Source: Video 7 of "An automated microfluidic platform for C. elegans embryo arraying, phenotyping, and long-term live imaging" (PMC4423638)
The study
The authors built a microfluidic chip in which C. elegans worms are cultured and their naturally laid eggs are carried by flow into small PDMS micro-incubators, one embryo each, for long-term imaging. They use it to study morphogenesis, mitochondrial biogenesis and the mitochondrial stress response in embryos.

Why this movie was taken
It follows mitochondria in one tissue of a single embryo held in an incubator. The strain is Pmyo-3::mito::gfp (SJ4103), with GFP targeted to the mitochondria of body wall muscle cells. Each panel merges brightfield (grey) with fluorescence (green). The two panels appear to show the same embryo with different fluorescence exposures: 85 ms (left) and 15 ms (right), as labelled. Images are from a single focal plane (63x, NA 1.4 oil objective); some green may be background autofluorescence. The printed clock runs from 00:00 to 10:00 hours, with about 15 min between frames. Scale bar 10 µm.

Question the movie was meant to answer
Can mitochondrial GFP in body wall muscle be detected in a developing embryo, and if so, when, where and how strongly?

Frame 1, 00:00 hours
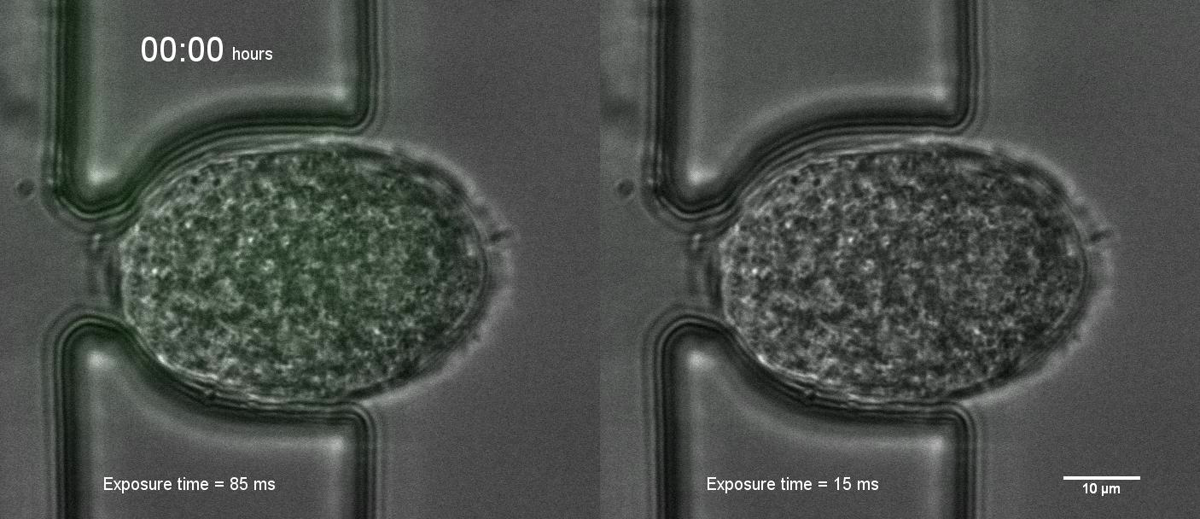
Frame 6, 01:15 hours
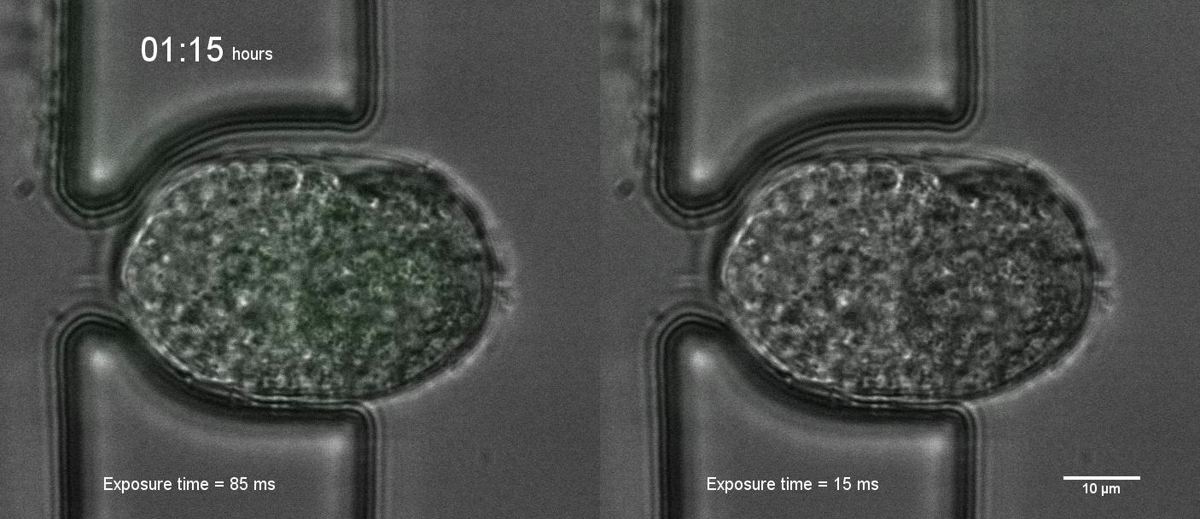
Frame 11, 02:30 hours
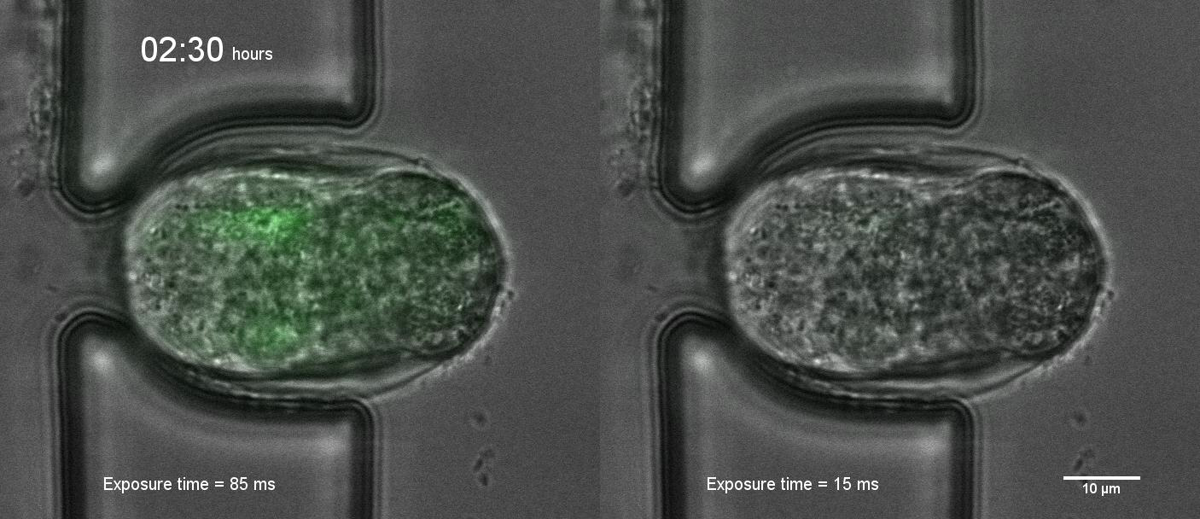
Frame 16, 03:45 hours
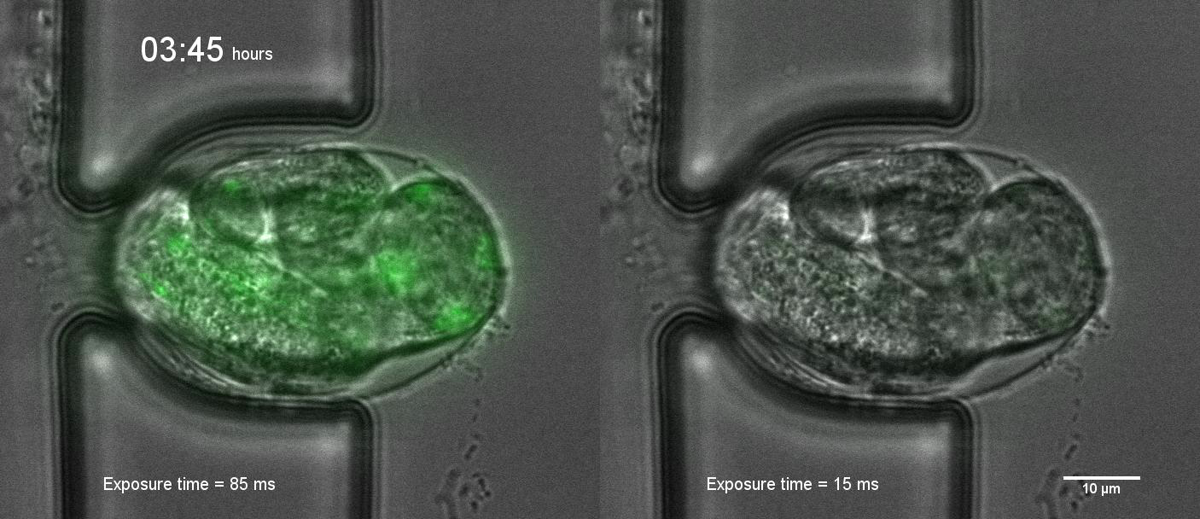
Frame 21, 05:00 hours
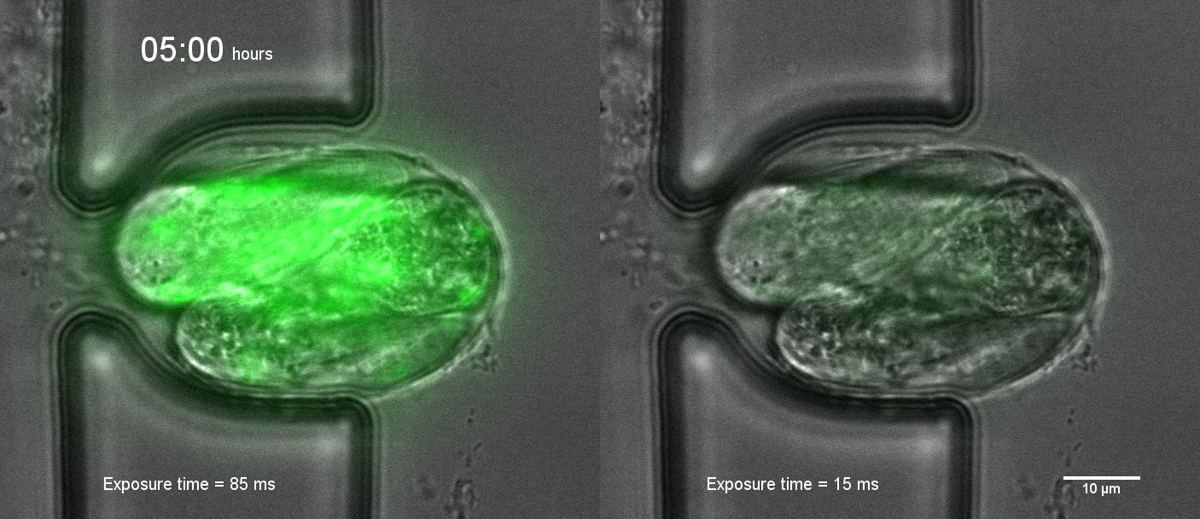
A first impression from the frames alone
Muscle reporter first becomes strong in one short axial zone beside the crease, not along the whole body. Seen: in the long exposure at 02:00-02:30 the two bright patches both lie on the narrow-opening side of the crease and end close to it. The far half stays diffuse, and by 02:30 one patch lengthens along the body away from the crease. Established: body wall muscle comes from several lineages (MS, C, D and one AB cell) whose descendants occupy different parts of the body. Inference: one lineage or axial region may activate myo-3, or load its mitochondria, ahead of the rest, so differentiation could spread along the axis. Alternatively, muscle in the far half may simply be out of the focal plane in a bent embryo. The notes treat the patches as left/right pairs but do not consider axial order.

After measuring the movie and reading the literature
Muscle glow brightens first beside embryo's fold
In the one worm embryo filmed, the glowing muscle mitochondria first become bright as a left-right pair of patches just beside the body fold; the far end follows by roughly 10-15 minutes, about one movie frame, so a wave of muscle maturation along the body is neither shown nor excluded.

The tests that would settle this cannot be run: there is one muscle embryo, one focal plane, 15-minute sampling, and no cell identities. The cause of the pattern is therefore untested.

What is seen is real. From 01:30-01:45 a pair of green spots rises on the narrow-opening side of the crease (2 of 2 patches, 1 of 1 embryo), reaching 54 and 27 grey levels above baseline by 02:15, against baseline changes of about 4. They appear in the short exposure and in Figure 4b, apparently the same embryo.

The description needs correcting. The far half is not just diffuse: a weak separate peak sits near its end by 01:45-02:00. Both patches, not one, lengthen toward the narrow opening, by about 100 pixels in an hour.

The key question is whether the far half is truly later. Summing light across the body should recover most out-of-focus signal. Over 540 choices of baseline, zone and threshold, the far zone was later in 533, with a median of 14 min, but by a full frame or more in only 232; the lag shrank to 9 min at the lowest threshold. The variants all come from one embryo. Several measurements speak against a real lead: the far sum already edges up in frame 7, the brighter far spot crosses threshold only 6 min after the later patch, and display clipping removes 9-13% of far-box pixels. The narrow-opening side is later in all 540 variants, though its baseline was still falling.

The likeliest reading is folded anatomy. Video 8 in side view shows head at the narrow opening, gut beyond and a tail curling under at the fold; a wild-type embryo in Figure 3b has a similar crease. By analogy, the patches are muscle just in front of the ventral fold, where both sides of the body lie in plane. Forward movement of muscle could explain the advancing edge, as a 2011 paper cited in PMC8814893 suggests by its title, but in-place brightening fits too.

The source paper pictures the pattern without discussing it; its Figure 4e curve is whole-embryo and flat here. The nearest paper opened, PMC7371654, reports lineage differences in hlh-1 level earlier in development. What remains new is a possible timing difference of about one frame in a single embryo. Spreading differentiation along the axis is neither shown nor excluded. Interest is low to moderate.

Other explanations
(1) Real regional or lineage order in reporter onset, about 30%. For: patches first in all thresholds tested; far later in 533/540 and narrow-opening side in 540/540 variants of one embryo; hlh-1 level differs between lineages (MSa above MSp and D). Against: lag about one sampling interval, shrinking to 9.4 min at the lowest threshold; far rise already hinted in frame 7; shape change and rotation by frames 12-13 alter the normalising level; display floor clips 9-13% of far-box pixels and none in the crease box, which biases toward a late far half; no cell identities.
(2) Focus alone, all muscle starting together, about 10%. For: single focal plane, folded body, small lag, clipping bias. Against: lag survives cross-summing.
(3) Autofluorescence, display or compression artefact, about 2%. For: diffuse central green fading over frames 1-6, blocky colour. Against: paired compact signal in both exposures and Figure 4b.
(4) Regional loading of mitochondria rather than promoter onset: small remainder; this reporter cannot separate them.

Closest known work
Nearest opened: PMC7371654 (passages): hlh-1 in MS, C and D muscle lineages at single-cell resolution to the 350-cell stage, with levels differing by lineage. Same: muscle precursors of one fate differ by lineage. Differs: earlier stage, transcription factor, no myo-3 or mitochondria. What is left as new: only the regional timing of this mitochondrial myo-3 reporter at fold stage, in 1 embryo.
PMC4423638 (source, opened): same images, pattern not discussed.
PMC2375026 (passages): myo-3::GFP starts in early embryonic myogenesis; ceh-13 limited to anterior body wall muscle; pooled cells.
PMC2694363 (passages): MYO-3::GFP in embryonic muscle, myosin first detected mid-embryogenesis; no axial order in passages read.
PMC8814893 (passages): muscle precursors form quadrants; cites Viveiros 2011 on anterior migration of embryonic muscle cells (not opened; a lead only).
PMC3419604 (passages): cites Hresko 1994, PMC2119906, unavailable.
PMC4764590 (passages): nothing relevant.

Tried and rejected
Saturation, baseline noise and single-panel artefact: rejected. Focus as the sole cause: tested by cross-summed light over 540 variants; disfavoured, not excluded, because 7 of 540 show no lag and floor clipping works against the far zone. Brightfield sharpness: inconclusive. Fine-structure-to-mean ratio: unstable at low signal, dropped. Head-side baseline was still falling in frames 6-8 (134, 122, 117), which may exaggerate its lateness. Second muscle embryo, cell tracking, z data: cannot be run. Ten literature searches found no axial order for myo-3 onset, but key older papers were unavailable.

